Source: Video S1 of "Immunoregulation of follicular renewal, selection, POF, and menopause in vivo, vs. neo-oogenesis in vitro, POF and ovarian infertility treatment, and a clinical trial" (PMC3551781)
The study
The authors review the regulation of the human ovary and describe cultures of cells scraped from the ovarian surface. The scrapings are meant to include surface epithelium cells, which they call ovarian stem cells, with some adjacent tunica albuginea and stromal cells. They ask what cell types such cultures can give rise to.

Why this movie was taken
It follows living cells in a secondary culture, meaning a primary culture that was trypsinized, can be stored frozen, and is then seeded again. The cells come from a 36-year-old woman. Filming began about four hours after seeding. No stain or fluorescent marker is mentioned; the image looks like phase contrast, the method the paper gives for its live cultures. Single panel, no printed clock or scale bar. The matching figure stills are labelled from about 1 to 31 min of the time lapse; the exact frame interval is not stated, and the file may consist of segments.

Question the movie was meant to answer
How do the shape, size, surface and contents of a cell in this culture behave over the filmed period?

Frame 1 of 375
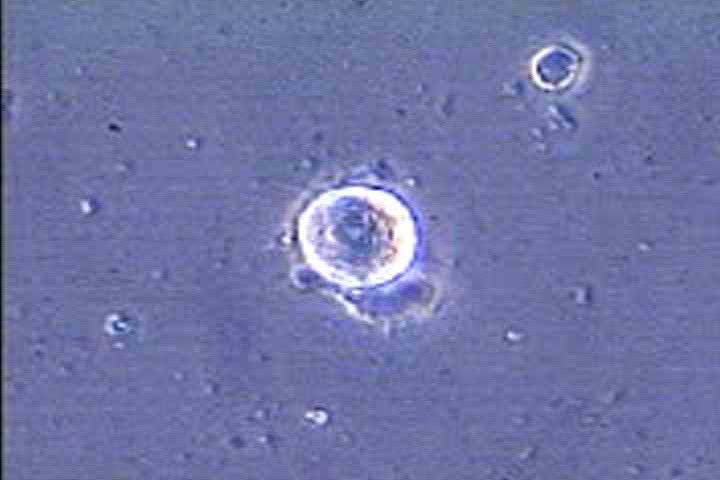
This culture holds cells scraped from the human ovarian surface, potentially epithelium mixed with stromal and tunica cells, that trypsin has stripped of their matrix and neighbour contacts and that must now re-attach. In other adherent cells, trypsinized cells round up under cortical actomyosin tension, then settle by integrin adhesion. Actin polymerization pushes out thin lamellae, while blebs form where pressure lifts membrane off the cortex. The movie tests how one such cell handles its shape, volume, surface and contents over roughly half an hour, and so what kind of cell it may be.

About four hours after seeding, the central cell is still mostly a tall, rounded body, since its thick rim shines with the phase halo of a steep edge. It has probably begun to attach: a thin, ruffled skirt with a fringed margin extends from one side, and a small rounded bulge, perhaps a bleb, sits beside it. Its cytoplasm is granular, with a darker central region that could be the nucleus or packed organelles; phase contrast alone cannot decide. A much smaller round cell or cell remnant lies apart, so the large cell has no visible cell contacts to guide it. One still cannot separate early spreading from a stressed, blebbing cell, nor establish its lineage.

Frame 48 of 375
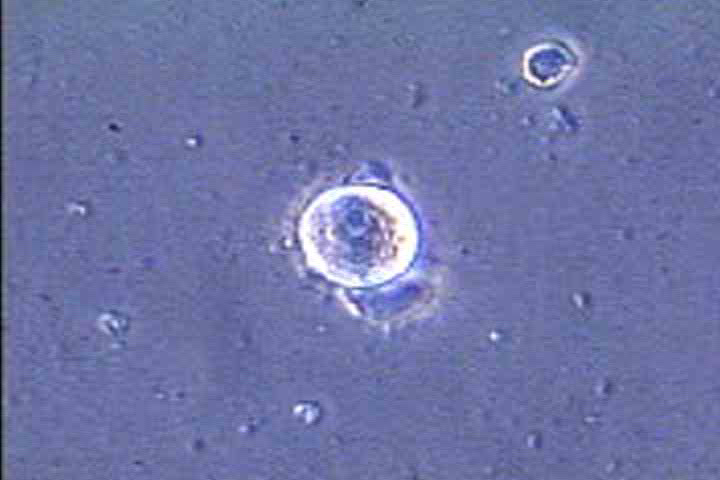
The cell is remodelling its edge while its main body holds steady, so membrane activity is local rather than a change in whole-cell volume. The small bulge beside the skirt shrinks early and is essentially gone, while a low protrusion on the opposite side gradually becomes taller and better defined. The bulge's withdrawal fits a bleb being pulled back as an actomyosin cortex reassembles beneath its membrane, although a retracting ruffle could look the same. The new protrusion could be pressure-driven or actin-driven; its slow, sustained growth does not decide between them.

The fringed skirt persists with modest reshaping, and the body remains tall, so net spreading has not visibly advanced. Attachment now looks likelier: the small round cell and loose particles drift slightly while this cell stays in place. Reversible edge activity favours a living cell, but does not exclude stress or reveal lineage. The granular contents show no clear reorganization.

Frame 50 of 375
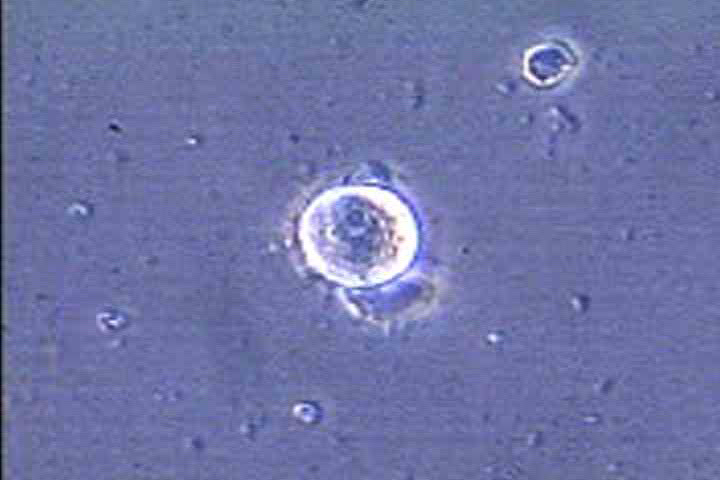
The cell holds its form over this very short interval: the rounded body, the fringed skirt and the low protrusion on the opposite side keep nearly the same outline and position. The protrusion that had been growing neither extends further nor collapses, so its membrane is changing slowly compared with this interval. A supporting actin network could stabilize both extensions, but two frame steps are too short to separate a true pause from slow continued growth.

The granular contents and darker central region also stay in place, with no sign of swelling, rupture or flattening. Slight changes in the contrast of the rim, contents and nearby particles occur together across the field, so they probably reflect illumination or focus rather than organelle movement. The question of early spreading versus stress remains open.

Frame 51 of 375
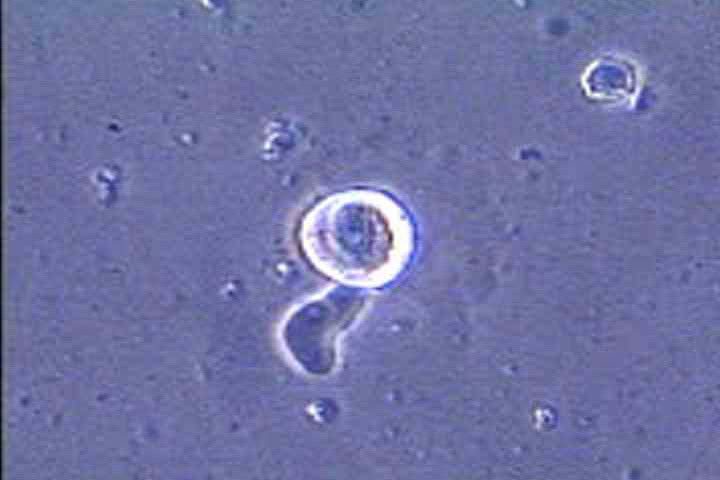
The cell has swapped its low, fringed skirt for one long, smooth protrusion, bent partway along and joined to the body by a neck, while the low protrusion on the opposite side is gone. Surrounding particles are rearranged at once, so the recording has probably skipped to a later segment. How fast the protrusion grew, and whether the skirt became it or retracted first, cannot be judged. The body keeps its position and a similar small round cell still lies nearby, so this is probably the same cell.

The smooth outline and largely granule-free interior, apart from a small inclusion near the bend, suggest cytoplasm pushed out by cortical contraction, like a large bleb or lobopodium. An actin-driven pseudopod remains possible. The round body is about 6% narrower than before the cut, as expected if some of its cytoplasm moved into the lobe, although a focus difference could contribute. Its granular contents look more compactly gathered. The cell is polarizing its edge activity rather than spreading evenly; earlier extensions were evidently temporary.

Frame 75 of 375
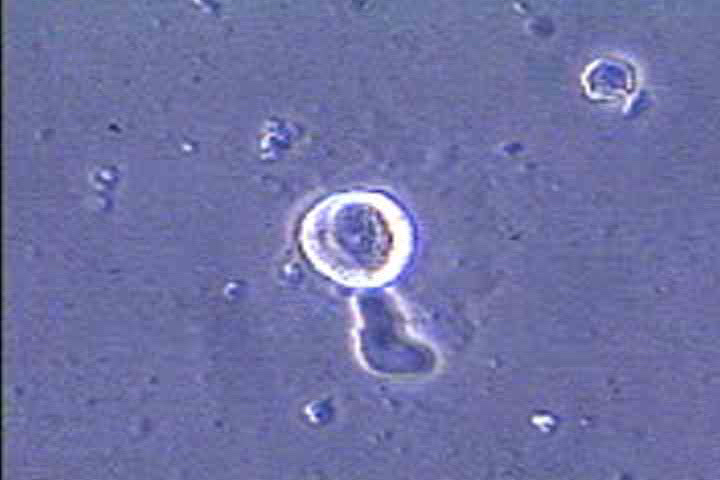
The cell is swinging its whole protrusion, rather than extending or retracting it. The lobe turns through roughly 60 degrees about its neck, moving fastest mid-interval, while keeping much of its length, bent outline and blunt tip. The neck itself also slides about 25 degrees around the body in the same direction, so the root of the lobe is not fixed. The retained shape suggests a cortex stiff enough to hold the lobe together, and the sweep argues against firm adhesion along its length.

The neck could travel if membrane were lifted on its leading side while cortex re-formed and drew in on its trailing side; stronger actomyosin contraction on one flank of the neck, or actin growth favouring the leading flank, could add the turn. Convection in the medium is less likely, because nearby particles show no matching sweep, and the granular contents show no rotation of the body that would carry the lobe around. The body stays round and tall, with no net spreading. This coordinated movement makes a living, probing cell likelier than a passively ballooning one, but lobe motility alone does not reveal lineage or exclude stress.

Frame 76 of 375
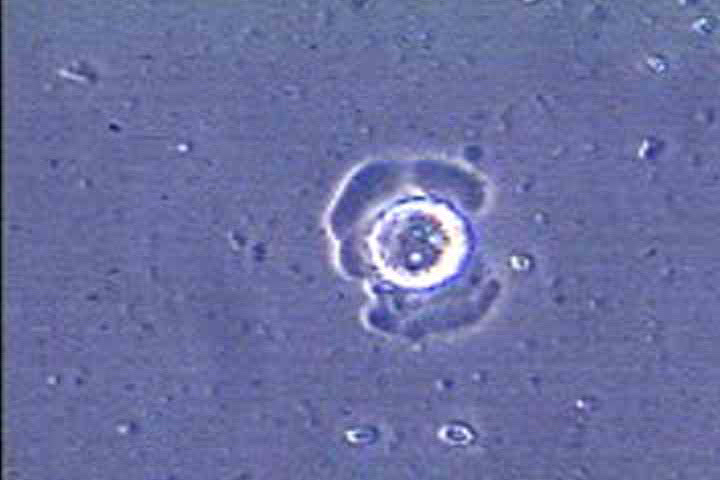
The cell now carries broad lobes around most of its round body instead of one narrow protrusion, a layout closer to radial spreading. The particles have been replaced by a different set and the small round cell has gone, so this is another cut: the change was not filmed, and this may be a different cell. Unlike the first cut, no landmark clearly spans this one.

The lobes look smooth and largely granule-free, which fits either lamellae built by branched actin that excludes organelles or flattened blebs. Notches separate them, and one side of the body has little visible skirt, suggesting several edge regions advancing independently. The body is about a tenth narrower but still tall; cytoplasm held in the lobes could account for that if the cell is the same. Its contents now include bright, round inclusions, perhaps vacuoles or lipid droplets, though focus could reveal them. If these lobes adhere, the cell is spreading; adhesion and lineage remain unproven.

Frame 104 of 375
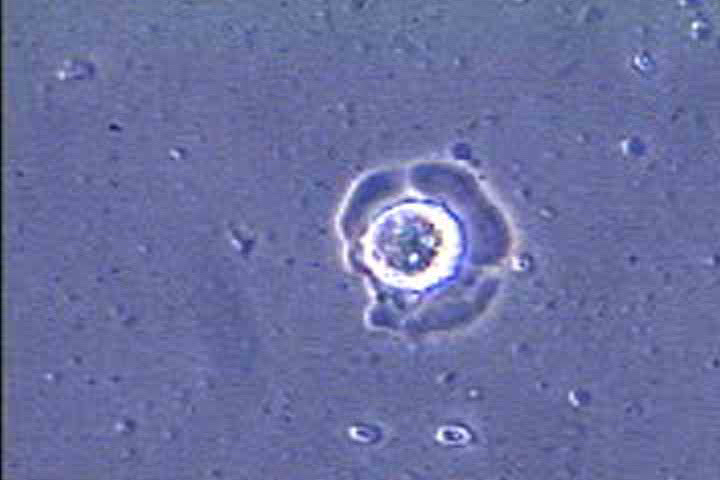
The cell is extending one lobe sideways around its body while it gives up margin on the opposite flank. The free end of this lobe advances fairly steadily through roughly 45 degrees along the bare flank, then widens outward until it almost meets the lower lobe, leaving only a narrow bright seam. Its other end stays at the same notch, so the lobe grows rather than simply rotating. Meanwhile the lobe across that notch narrows by about a third, and the small lobe beyond it is reduced to a thin rim.

This pairing of gain and loss suggests cytoplasm passing from one side to the other. Branched actin spreading laterally along the edge could drive the advance, with contraction drawing in the narrowing flank. Cytoplasm peeling membrane off the cortex as it flows sideways is an alternative, known from "circus movements" in dissociated embryonic cells. The smooth, granule-free lobe fits either.

The body stays round and tall and its bright inclusions persist. It also slips slightly away from the growing lobe, in the direction loose particles drift, so it is probably not firmly held to the dish.

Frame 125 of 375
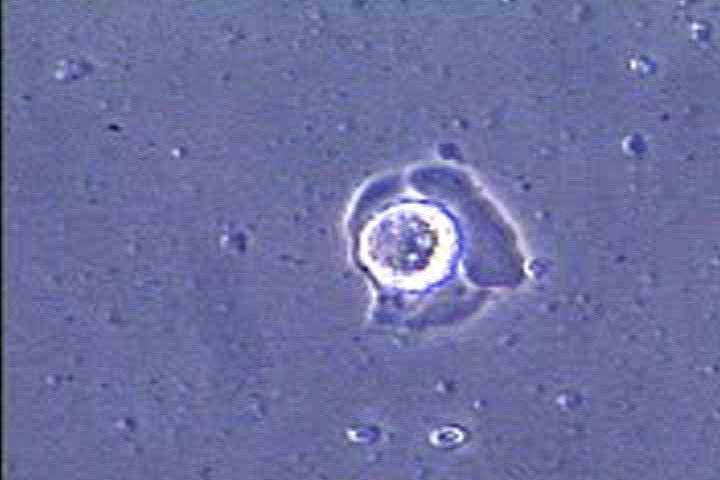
The cell is now redistributing its margin rather than enlarging it evenly. The lobe that nearly closed the ring advances further around the body at first, then slows almost to a stop while it swells outward, and its neighbours on both sides narrow. Its blunt free end pushes the seam along the flank and develops a sharp outer corner, so the outline turns from rounded to angular. Its other end still holds at the same notch.

This growth paired with loss suggests that cytoplasm is shared between lobes, with contraction squeezing the neighbours and a weaker or detached cortex yielding at the advancing end. The slowing near the lower lobe could mean that re-formed cortex or the neighbouring margin resists further sideways peeling, so pressure bulges the corner instead. A circumferential, bleb-like flow is therefore somewhat likelier than simple spreading, though branched actin advancing sideways remains possible. A small particle at the corner is displaced outward with it while other particles drift the opposite way, so the edge probably pushes or holds it.

The body stays round, with its bright inclusions retained. My earlier impression of a ring nearing completion overstated its stability: the margin is still being reworked, without the main mass flattening.

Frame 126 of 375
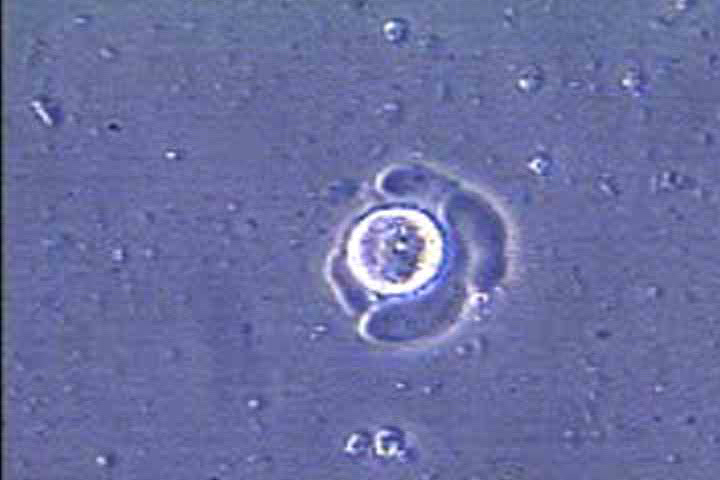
The cell has rearranged its margin into curved lobes nested beside one another. Most loose particles shift position at once, so this is probably another cut, and the intervening flow was not filmed. The similar body and broad margin suggest the same cell, without proving it.

One long lobe now hugs the body's flank and ends bluntly beneath it, while a separate crescent lies outside part of it. The sharp corner has gone, and part of the opposite flank carries little margin. A likely explanation is cytoplasm advancing beneath freshly detached membrane while cortex re-forms behind it, leaving seams between successive lobes. This layout fits circumferential blebbing better than uniform spreading, although overlapping actin-driven lamellae could look similar, and one still cannot show which way the lobes travel.

A particle at the outer seam may be the one seen at the earlier corner, which would suggest it sticks to the surface. The granular body remains compact and tall, so its main mass still has not flattened.

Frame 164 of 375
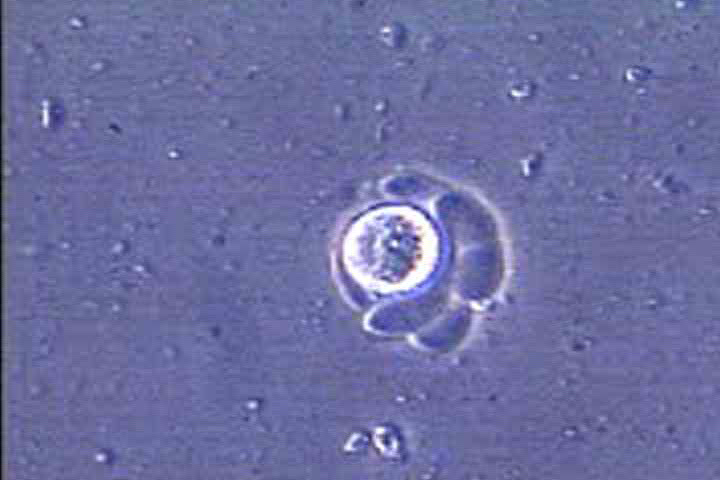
The cell is adding a new lobe at its margin, at the junction between the outer crescent and the long inner lobe. First the crescent fills out at its blunt end, leaving a faint seam across its middle. Little else happens until a small bud appears beside that end, then swells quickly along the outside of the inner lobe. The crescent's filling and the bud both advance the same way around the body, and in the same direction as the lobe that had nearly closed the ring earlier, so the cell seems to favour one direction.

This stepwise renewal fits circumferential blebbing: pressure probably pushes cytoplasm through a weak spot in the cortex, and the seams may mark older cortex left behind. Local actin growth remains possible. The lobe on the opposite flank thins and the one above the body shrinks slightly, as if cytoplasm were shared between them.

The particle stays at the crescent's end, beside the bud, strengthening the idea that it sticks to the surface. The granular body stays round and tall, so the cell renews its margin without spreading.

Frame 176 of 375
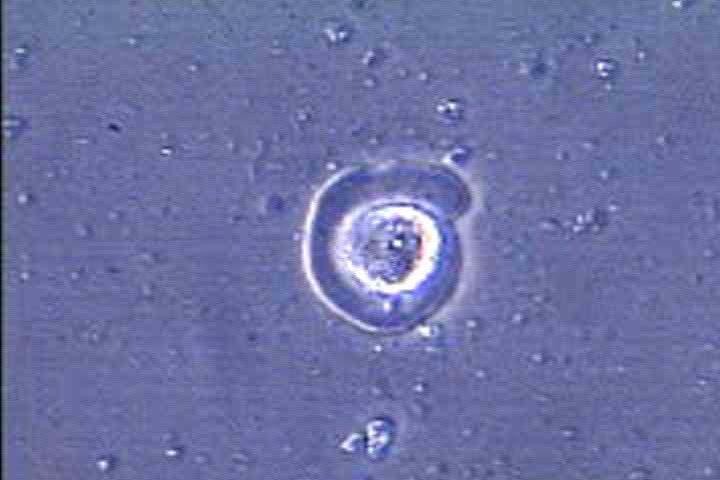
The cell has replaced its separate, seamed lobes with one smooth lobe that wraps nearly the whole body. Before this, the new bud kept enlarging along the outside of the inner lobe, more slowly toward the end, while the inner lobe and the opposite margin thinned a little. Most loose particles then jump at once, so another cut hides the transition. A particle pair below the cell stays nearly in place, making this probably the same cell.

The single lobe tapers along one flank and ends in a blunt tip beside a notch. If that tip leads, it runs the same way round as the bud did, suggesting a persistent direction. Loss of the seams suggests that old cortical barriers were dismantled or resorbed, letting cytoplasm share one compartment. This fits circumferential blebbing, though a broad actin-driven lamella remains possible.

The halo softens on one side, where granular contents grade toward the margin, so the body may slope more gently there. Focus could contribute, and stable spreading is still unproven.

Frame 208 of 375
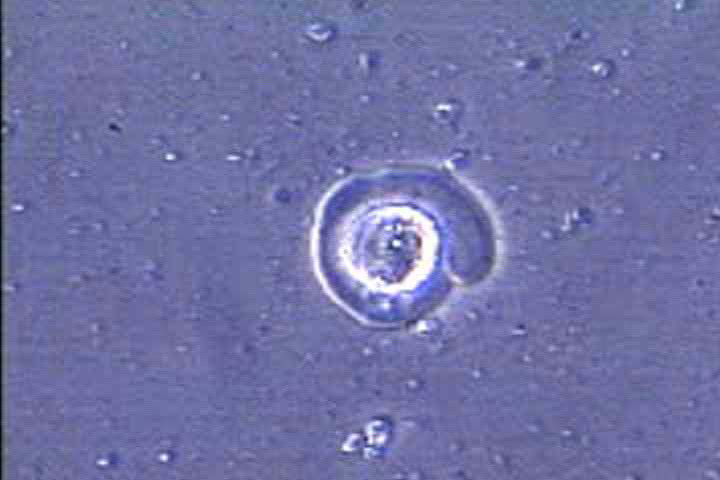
The cell is sending its wrapping lobe further around the body, confirming that the blunt tip leads. Tip and notch advance together at a fairly steady pace through roughly 45 degrees, and the lobe passes outside the older margin on that flank. The opposite margin loses about a quarter of its width, so the cell probably shifts cytoplasm toward the front rather than simply gaining area.

The contents do not turn with it: bright inclusions in the body and a granule in the lower margin hold their places. Surface particles beside the lobe also stay put as it passes, although their attachment is uncertain. The deformation therefore travels around the cell without rotating it as a whole.

Pressure probably lifts membrane progressively at the tip while cortex re-forms and contracts behind, as in circus movements of other dissociated cells. Laterally propagating actin assembly remains possible. The body stays tall, so this persistent motility still has not produced stable spreading.

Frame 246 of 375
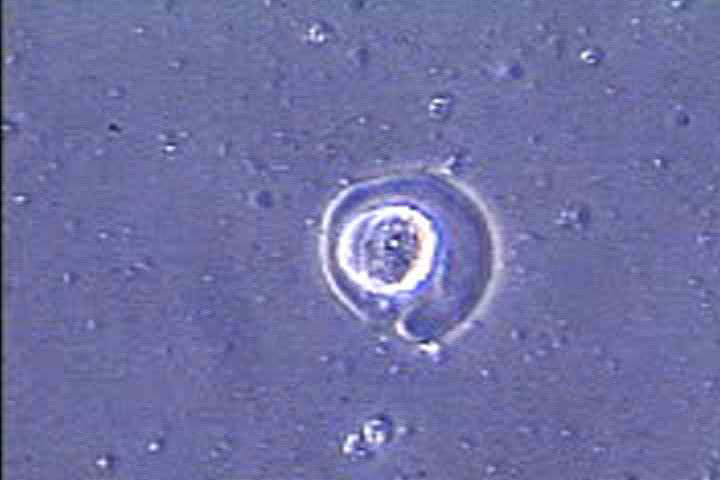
The cell keeps driving its lobe around the body, and the blunt tip travels steadily through roughly another 55 degrees to reach the older lower margin. The opposite flank loses about another third of its remaining margin, again suggesting that contraction there feeds cytoplasm toward the front. Behind the tip, the lobe's inner border fades and its interior blends toward the body, perhaps as old cortex is dismantled, though overlap or focus could contribute.

A particle at the lower margin stays put until the tip arrives, then moves outward with the new edge. The advancing surface therefore probably pushes or carries it, so the particle was at most weakly held to the dish. The inclusion in the lower margin hardly moves, again arguing against whole-cell rotation.

The body's rim has sharpened on the flank where it had softened, which weakens my earlier suggestion of a gentler slope there. Persistent circumferential blebbing remains the better explanation, although a travelling actin wave is not excluded.

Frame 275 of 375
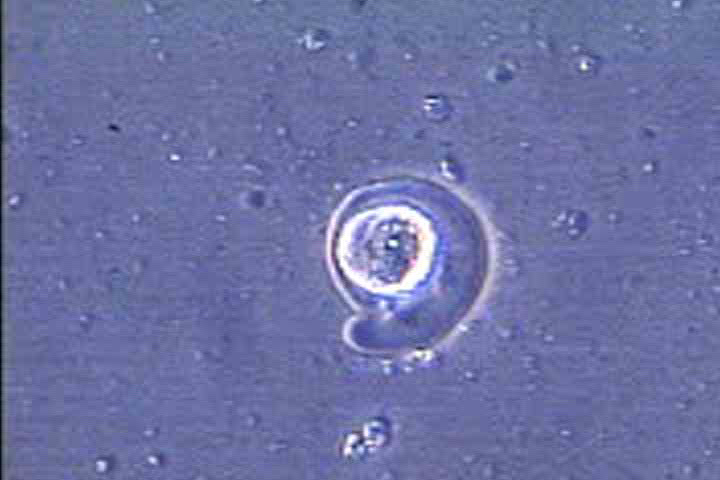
The cell drives its lobe on past the older lower margin, and the blunt tip now stands clear of the outline as a short finger. The tip moves at a fairly steady pace through roughly another 35 to 40 degrees, in the same direction as before. The rest of the margin meanwhile draws in: by about a third on the flank opposite the lobe, and slightly along the lobe's own flank and above the body. This fits a contracting cortex squeezing cytoplasm toward a front where the membrane yields more easily, although a travelling actin wave could produce the same pattern.

The inclusion in the lower margin and the body's bright contents keep their places, so the deformation still travels around a non-rotating cell. The particle below shifts slightly outward but falls behind as the tip passes, so the surface pushed it aside rather than carried it along. A particle above the body is left just outside the retreating margin, suggesting that the edge there is not firmly anchored. The body stays round and tall, without stable spreading.

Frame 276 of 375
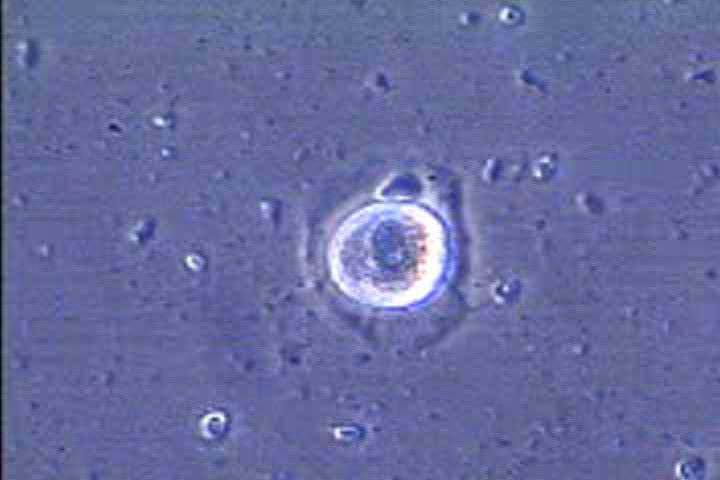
The cell now looks as if it has drawn its thick lobe back into the body and holds a very thin, angular skirt around it. Nearly all the particles are replaced at once, so this is another cut: the retraction was not filmed, and this may be a different cell.

The body is rounder and clearly wider than before. If it is the same cell, cytoplasm probably flowed back from the lobe, so the wider body need not mean growth. The skirt's faint contrast suggests a much thinner sheet than the lobe, and its corners joined by fairly straight edges suggest anchorage at a few adhesion sites under tension. That is the best hint so far of early spreading, although retracted membrane could leave similar remnants.

A small, smooth, granule-free bulge on the upper flank resembles a bleb, so pressure-driven activity probably continues. The bright inclusions are less distinct and a darker central region stands out, perhaps the nucleus, but focus could explain both. The body remains tall, and lineage is still unresolved.

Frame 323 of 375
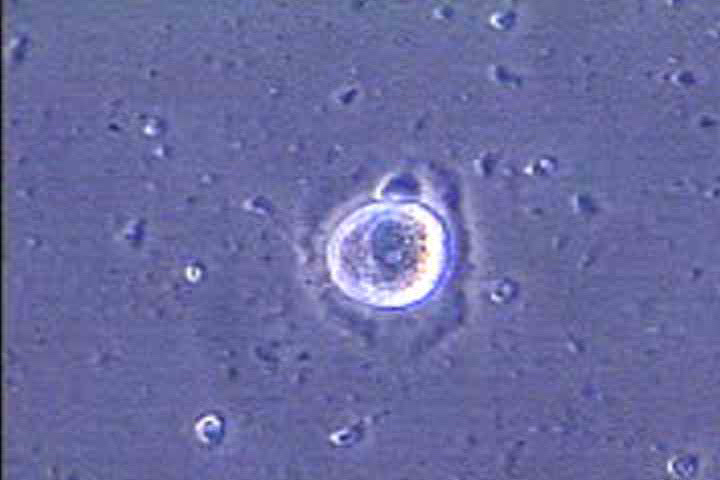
The cell is in a quiet phase: the round body, the thin skirt and the small upper bulge all keep nearly the same form, with no lobe travelling around the margin. Several nearby particles drift and reorient while the cell stays put, so it is probably held to the dish, most likely through its skirt, though its greater size would also make it drift less. The skirt's edge looks fainter and slightly less angular in places, but without clear advance.

The bulge neither swells nor retracts. My earlier suggestion that pressure-driven activity continues is therefore weakened: re-formed cortex may have stabilized the bulge, or contraction may be too weak to pull it in. Anchorage could have damped the circling motility, if this is the same cell, but declining health could also quiet it. The bright rim and unchanged granular contents show no sign of lysis. The darker central region stays in place, as a nucleus might, but its identity remains unproven.

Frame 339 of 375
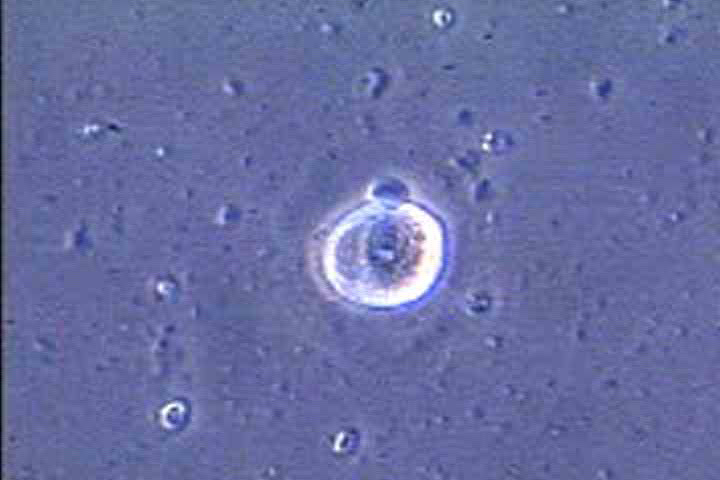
The cell has replaced its angular skirt with a much fainter and wider margin, while its round, tall body and small upper bulge persist. Most particles shift at once early in the interval, so another cut hides the change; the matching body and bulge make this probably the same cell.

The faint margin runs as a rounded line around the body, about 30% farther from the body's centre than the skirt's edge was, and encloses a zone slightly darker than the medium. The likeliest reading is that the skirt spread and thinned into a flat lamella with very little optical thickness, its corners smoothed out as its edge advanced. An optical ring is less likely, because no line lay at that distance around the same body before the cut and nearby particles are about as sharp as before, but a subtle focus change is not excluded. The body has not flattened, so spreading so far would involve only a thin peripheral sheet.

After the cut the cell is almost still, with no travelling lobe. The persisting bulge suggests a stabilized cortex rather than a short-lived bleb. The contents look more sorted, with a paler zone along one flank and granules around the dark central region, perhaps organelles gathered near the nucleus. The intact bright rim argues against lysis, and a widening thin margin would favour adhesion over declining health.

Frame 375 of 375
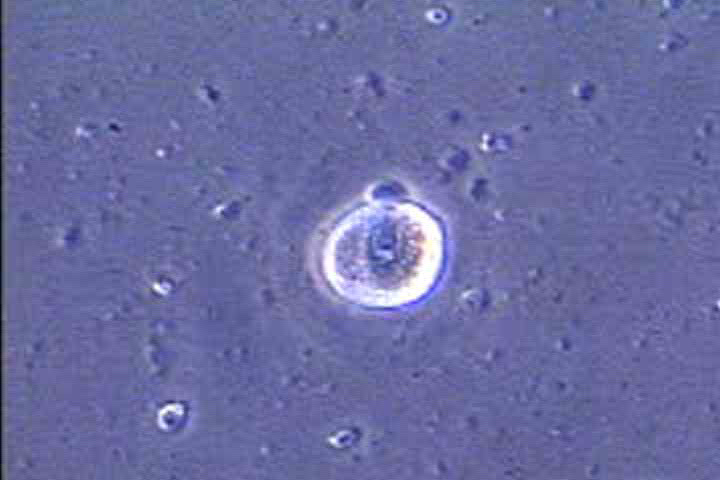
The cell ends the recording nearly still: its body stays round and tall, and no new lobe forms. The upper bulge persists and at most settles slightly lower, as expected if re-formed cortex holds its membrane, though weak contraction could also leave it in place. Loose particles drift slowly while the cell and its dark central region keep their positions, so the cell is probably attached, although its size would also slow its drift.

The wide, faint margin stays in place around the body throughout and creeps outward by at most a few per cent. Its persistence fits a thin lamella that is held to the dish and is no longer reshaped by travelling lobes, though nothing here labels adhesions. Inside, the paler flank gradually looks more finely granular and its inner arc becomes less even, perhaps as organelles disperse back into it; a slow focus change could look the same.

Across the segments, the movie shows vigorous, changing surface motility followed by quiet and a probable thin, wide margin, without lysis or flattening of the main body. It cannot establish lineage, stemness or, given the cuts, one cell's continuous history.

